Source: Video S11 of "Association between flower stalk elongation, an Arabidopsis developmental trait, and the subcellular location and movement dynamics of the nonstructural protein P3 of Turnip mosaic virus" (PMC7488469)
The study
The authors compare P3 proteins from two TuMV strains, UK 1 and JPN 1, which earlier work showed affect Arabidopsis development differently. They express GFP-tagged wild-type and point-mutant P3 in Nicotiana benthamiana leaves by agroinfiltration and follow them by confocal microscopy. P3 had previously been reported to associate with the endoplasmic reticulum (ER).

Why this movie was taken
It records a mutant UK 1 P3 in which lysine 279 is replaced by threonine, the residue found in JPN 1 (P3[UK1 K279T]-GFP), in leaf cells 2 days after infiltration. Green is the GFP-tagged P3; no separate ER marker is mentioned for this movie. Single panel, 20 frames, 512 by 512 pixels. Scale bar 40 µm. The frame interval is not given and no clock is printed.

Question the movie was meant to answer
How is the tagged mutant protein distributed in the cells, and what, if anything, changes in that distribution during the recording?

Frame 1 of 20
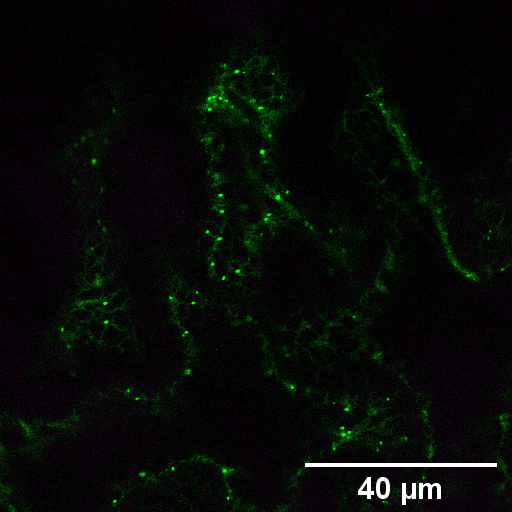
These are probably epidermal cells of a *Nicotiana benthamiana* leaf, where a large central vacuole presses the cytoplasm into a thin layer against the wall, crossed in places by strands. Within that layer the endoplasmic reticulum (ER) forms a cortical net of tubules and sheets, and in plant cells generally, myosins moving on actin remodel the net and carry Golgi stacks and other organelles along it. P3 is a membrane protein of the virus. In one related potyvirus, tobacco etch virus, P3 sits in the ER membrane and forms puncta that associate with Golgi and travel along actin [PMC7522550]. The movie tests where UK 1 P3 settles when lysine 279 becomes threonine, and whether those structures move.

At this moment the mutant P3-GFP occupies two pools. A fainter one traces polygonal meshes where cortical cytoplasm lies in focus, and thin lines along the cell edges, as expected for ER, although no ER marker confirms it. The other is concentrated in bright puncta, mostly 0.6–0.9 µm across, lying on or beside the mesh and edges and clustered in a few places. They could be Golgi bodies, ER exit sites or P3 aggregates; shape alone cannot decide. The dark interiors are probably vacuole, so the protein stays largely with cytoplasmic membranes. A single frame cannot show whether any puncta are moving.

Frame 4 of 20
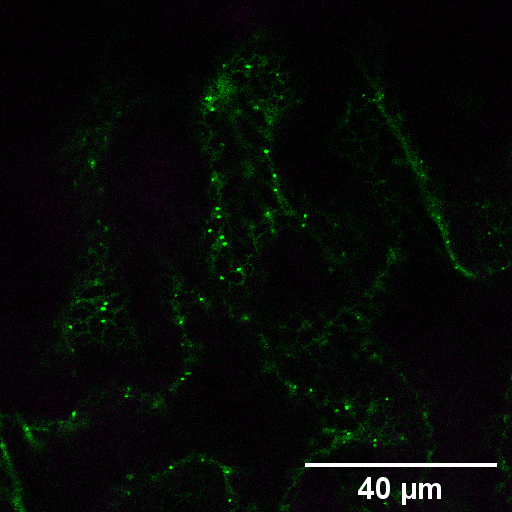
The cell is now seen carrying some P3-GFP puncta along its cytoplasm, in both directions, while others stay put. In the central cell, two puncta appear to advance about 6–7 µm along a cytoplasmic strand or cell edge by frame 3, then stall near a junction and merely change their relative positions. On the same path a third goes the opposite way, about 4 µm between frames 2 and 4, toward a bright punctum that stays almost in place, so leaf drift cannot explain the difference. Directed runs ending in pauses fit myosin-driven transport on actin, as for Golgi stacks in other plant cells, and opposed runs would need tracks of both polarities or some passive drag by streaming or ER. Neither actin nor Golgi is labelled, and without a frame interval no speed can be given.

The membrane pool is also reshaped: meshes change outline, and the diffuse strand beyond that junction largely fades. Streaming and ER remodelling probably contribute, though a small focus shift could also hide the strand. The mutant nevertheless keeps its two pools, mesh and puncta, so its overall distribution is unchanged.

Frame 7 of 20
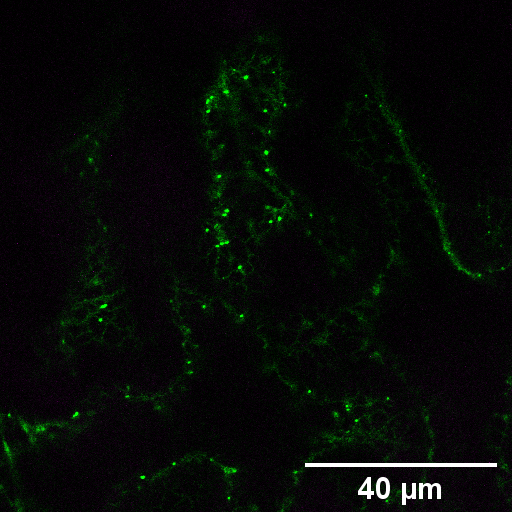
The cell keeps moving P3-GFP puncta individually, even along one path. In the central cell, the large punctum on the edge above the junction stays put across all four frames, while its lower neighbour creeps about 1–2 µm toward it. The next one down leaves by frame 5, probably running about 5 µm to the junction, after which it cannot be followed. A bright pair appears below the junction by frame 5 and then lingers, and more puncta line up above the stationary one by frame 6; these could be arrivals or puncta rising into focus. Tethering of some puncta while others engage motors would explain such neighbours, though neither is labelled.

The diffuse pool shifts too: by frame 7 a faint arched band reaches the junction from the opposite side of the cell, probably a rearranging cytoplasmic strand with its ER. Along the opposite edge, puncta regroup into a short row without evident fusion. Mesh and puncta both persist, so the mutant protein is being rearranged within its two pools rather than redistributed between them.

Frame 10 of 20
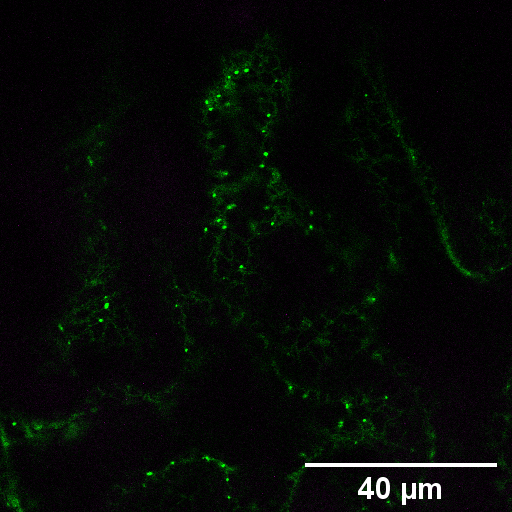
The cell now splits the pair of P3-GFP puncta that had lingered below the junction. One stays within about 1 µm, while the other appears to move to the junction by frame 8 and then 6 µm or so onward along the far arm by frame 10, stopping beside a punctum that barely moves. This is probably one particle, though look-alikes could have exchanged between frames. A resumed run after a pause suggests that puncta can attach to and release from the transport machinery, rather than being permanently mobile or anchored.

Along the opposite edge, the short row travels about 3–4 µm toward the arched band and loosens, while a punctum on the mesh just behind it stays put. Such shared drift fits local streaming or ER movement. The arched band itself thickens and brightens by frame 10, and it now meets the strand just below the long-stationary punctum, about 10 µm from the junction it reached at frame 7. The strand at the junction meanwhile opens into small meshes. Both changes are probably cytoplasm and ER remodelling, though slight focus change could contribute. Both P3 pools persist, with no clear conversion of mesh into puncta.

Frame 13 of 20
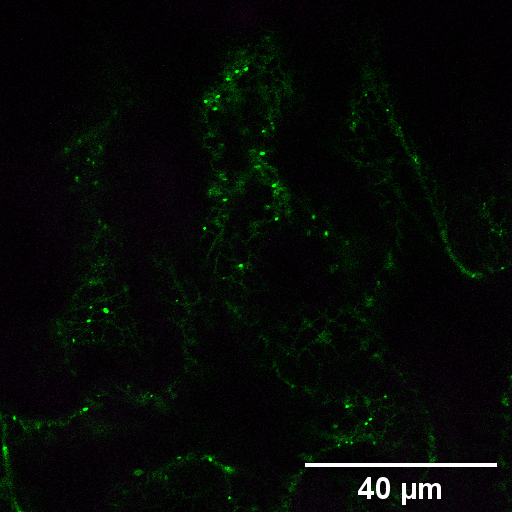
The cell goes on treating neighbouring P3-GFP puncta differently. Of the two lying on the far arm beyond the junction, one edges about 3.5 µm further outward, mostly after frame 11, while its companion shifts only about 1 µm. Meanwhile a punctum emerging just below the long-stationary one seems to pass the new branch point there and go about 4 µm along the near arm, the strand leading toward the junction, by frame 13, though faint neighbours make that track uncertain. The stationary punctum and the cluster at the cell's tip hold within about 1 µm, so these displacements are not leaf drift. They fit intermittent motor or streaming forces acting on some particles while others remain tethered.

On the opposite edge, the row probably runs on toward the foot of the cross-band, its rear punctum covering nearly 6 µm in slowing steps, and by frame 13 only one punctum stands clear beside a diffuse patch there. Puncta may be collecting where cytoplasm turns from the edge into the band. The diffuse pool also gathers at the branch point, where band and arms form a branched strand, probably through cytoplasmic and ER rearrangement. Elsewhere the fine mesh persists, so the mutant's two-pool distribution still holds.

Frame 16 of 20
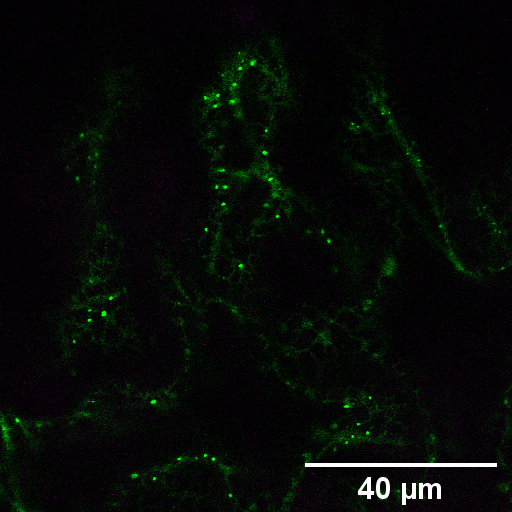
The cell now lays a cytoplasmic route between its tip and the branch point below the stationary punctum. In the central cell, a diffuse P3-GFP band links the two by frame 15, then breaks by frame 16, leaving a stub at the tip, just as the cross-band to the opposite edge becomes brightest. Tip puncta, previously in a compact row, spread down the tip end of this route over several micrometres, while the trio beside them holds its place. A second punctum lies beside the stationary one at frame 14, shifts about 2 µm toward the tip and dims at frame 15, and is gone by frame 16; it may have left along the band or out of focus. A reorganizing actin strand carrying ER would explain this, though actin is unlabelled.

On the far arm, the trailing punctum moves about 3.5 µm outward, closing on its slower companion without fusing. At the foot of the cross-band, a bright clump at frame 14 resolves into a spread row of about four puncta by frame 16, so puncta that had gathered there were probably crowded together rather than lost; arrivals or refocusing could add to them. Mesh and puncta both persist.

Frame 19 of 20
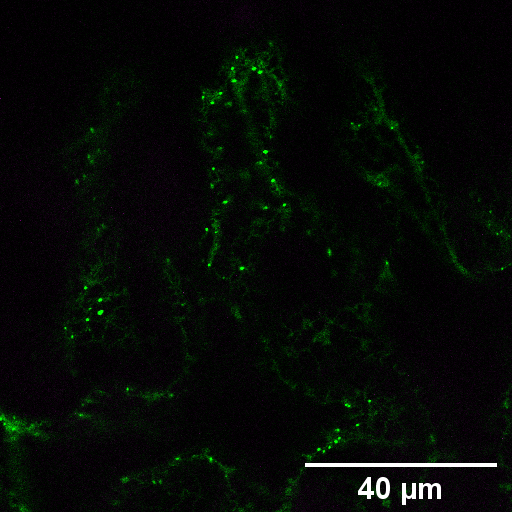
The cell re-forms the route it had just lost: the diffuse P3-GFP band from tip to branch point is continuous again by frame 18, so its break at frame 16 was a brief interruption. As it returns, the cross-band to the opposite edge fades to less than half its frame 16 brightness, as if cytoplasm and ER were shifting between strands, though focus drift could contribute. Tip puncta that had spread down the band now lie nearer the tip, while the stationary punctum holds.

On the far arm, the two puncta close up by frame 17, and from frame 18 only one elongated spot remains, shifting slightly outward. It carries about as much signal as the pair did at frame 17, so merging or unresolved overlap fits better than loss of one from focus. The punctum left below the junction when the earlier pair split, nearly still until now, probably creeps almost 3 µm toward the near arm, so a lingering particle can start to move. In a neighbouring lower cell, puncta align in a string along the edge, consistent with a shared cytoskeletal or ER track. At a far-left cell corner, P3-GFP builds up into a brighter patch, by gathering cytoplasm or a focus change. Mesh and puncta still coexist.

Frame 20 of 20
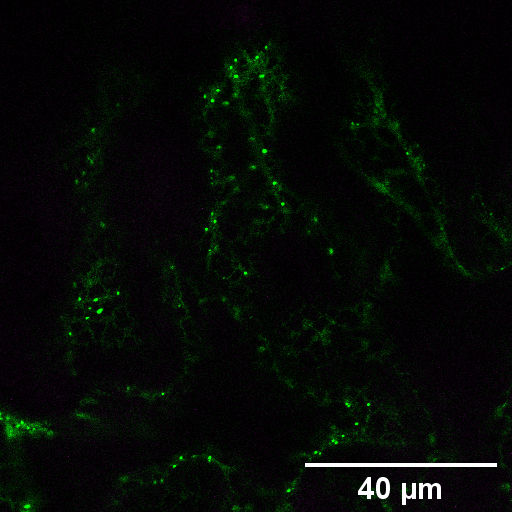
The cells end the recording still rearranging P3-GFP without changing where it resides. In the central cell, the long-stationary punctum and the trio near the tip hold within about 1 µm, while the close tip pair separates: one punctum barely shifts and the other probably moves 2-3 µm. A punctum seated on a node of the lower mesh, in place until now, shifts a little over 1 µm, so even a well-held one can give way. The merged-looking far-arm spot stays single, which still cannot prove fusion. Part of the faded cross-band returns beside the opposite edge, supporting reversible strand and ER remodelling.

In the neighbouring cell to its right, a patch of diffuse P3-GFP extends into a continuous strand. One edge punctum may have run about 6 µm, unless a different one came into focus. The lower cell's string splits into two groups, and the patch at the far-left corner brightens further.

Overall, the K279T mutant keeps its ER-like mesh and puncta, some mobile and some tethered. Without wild-type P3 or organelle markers here, the movie cannot show what the substitution altered or what the puncta are.

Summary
These leaf cells, probably epidermal, hold P3[UK1 K279T]-GFP in two coexisting pools: an ER-like mesh with diffuse strands, and bright puncta on or beside it. Both are present from frame 1 to frame 20. Thin cytoplasm around large vacuoles probably confines the protein to these paths.

In the central cell, some puncta run 6–7 µm and stall while another on the same path goes the opposite way (frames 1–4), and one probably resumes after a pause (frames 7–10). The punctum on the edge above the junction, and another beside the opposite edge, hold within about 1 µm throughout. Neighbours behaving so differently rule out simple leaf drift and fit intermittent motor or streaming forces plus tethering, as for Golgi stacks in other plant cells.

Strands are remodelled too. A cross-band thickens by frame 10 and forms a new branch point below the stationary punctum. A band from the tip to that branch point links up by frame 15, breaks at frame 16 as the cross-band peaks, and re-forms by frame 18 as the cross-band fades. By frame 20 a neighbouring cell has extended a long diffuse strand. No elapsed times or speeds can be given, because the frame interval is unknown.

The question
The movie answers it partly. The mutant protein is distributed between an ER-like mesh and puncta (frame 1), and that pattern still holds at frame 20. What changes is arrangement: puncta move, pause, regroup or stay put (frames 1–4, 7–10, 13–16), and strands form and fade (frames 10–20). No lasting shift from mesh to puncta is evident: puncta hold about 13–17% of the signal in every frame, without a trend, though focus changes and a few saturated cores could hide a small one. ER identity rests on shape alone, and the puncta remain unidentified. Without wild-type UK 1 or JPN 1 P3 here, the movie cannot show whether K279T alters location or mobility.

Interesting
1. Two puncta on opposite edges stay within about 1 µm throughout while neighbours travel; a tip group drifts only 1–2 µm. They may be anchored, perhaps at ER–plasma membrane contacts such as those carrying VAP27 or SYT1 [PMC5100027]. I am confident of the near-immobility, not the cause. Co-imaging with VAP27 or SYT1, Golgi and ER-exit-site markers, plus latrunculin B, would separate anchoring from lack of a motor.

2. Two far-arm puncta close up by frame 17 and appear as one elongated spot from frame 18, with about the signal of the pair at frame 17. P3 bodies might fuse or cluster, but overlap is equally plausible; loss of one from focus is less likely. Confidence in fusion is low. Fast z-stacks with photoconvertible P3 would show whether contents mix.

3. A node in the lower mesh of the central cell carries a bright punctum that keeps within about 1 µm from frame 1 to 19, then shifts a little over 1 µm by frame 20, while strands elsewhere rearrange. It could be a persistent ER node, a feature proposed elsewhere to anchor the ER to the plasma membrane [PMC4033215]. Confidence is high for persistence, low for identity. An ER-lumen marker with persistency mapping, with and without P3, would test whether P3 affects ER stability.

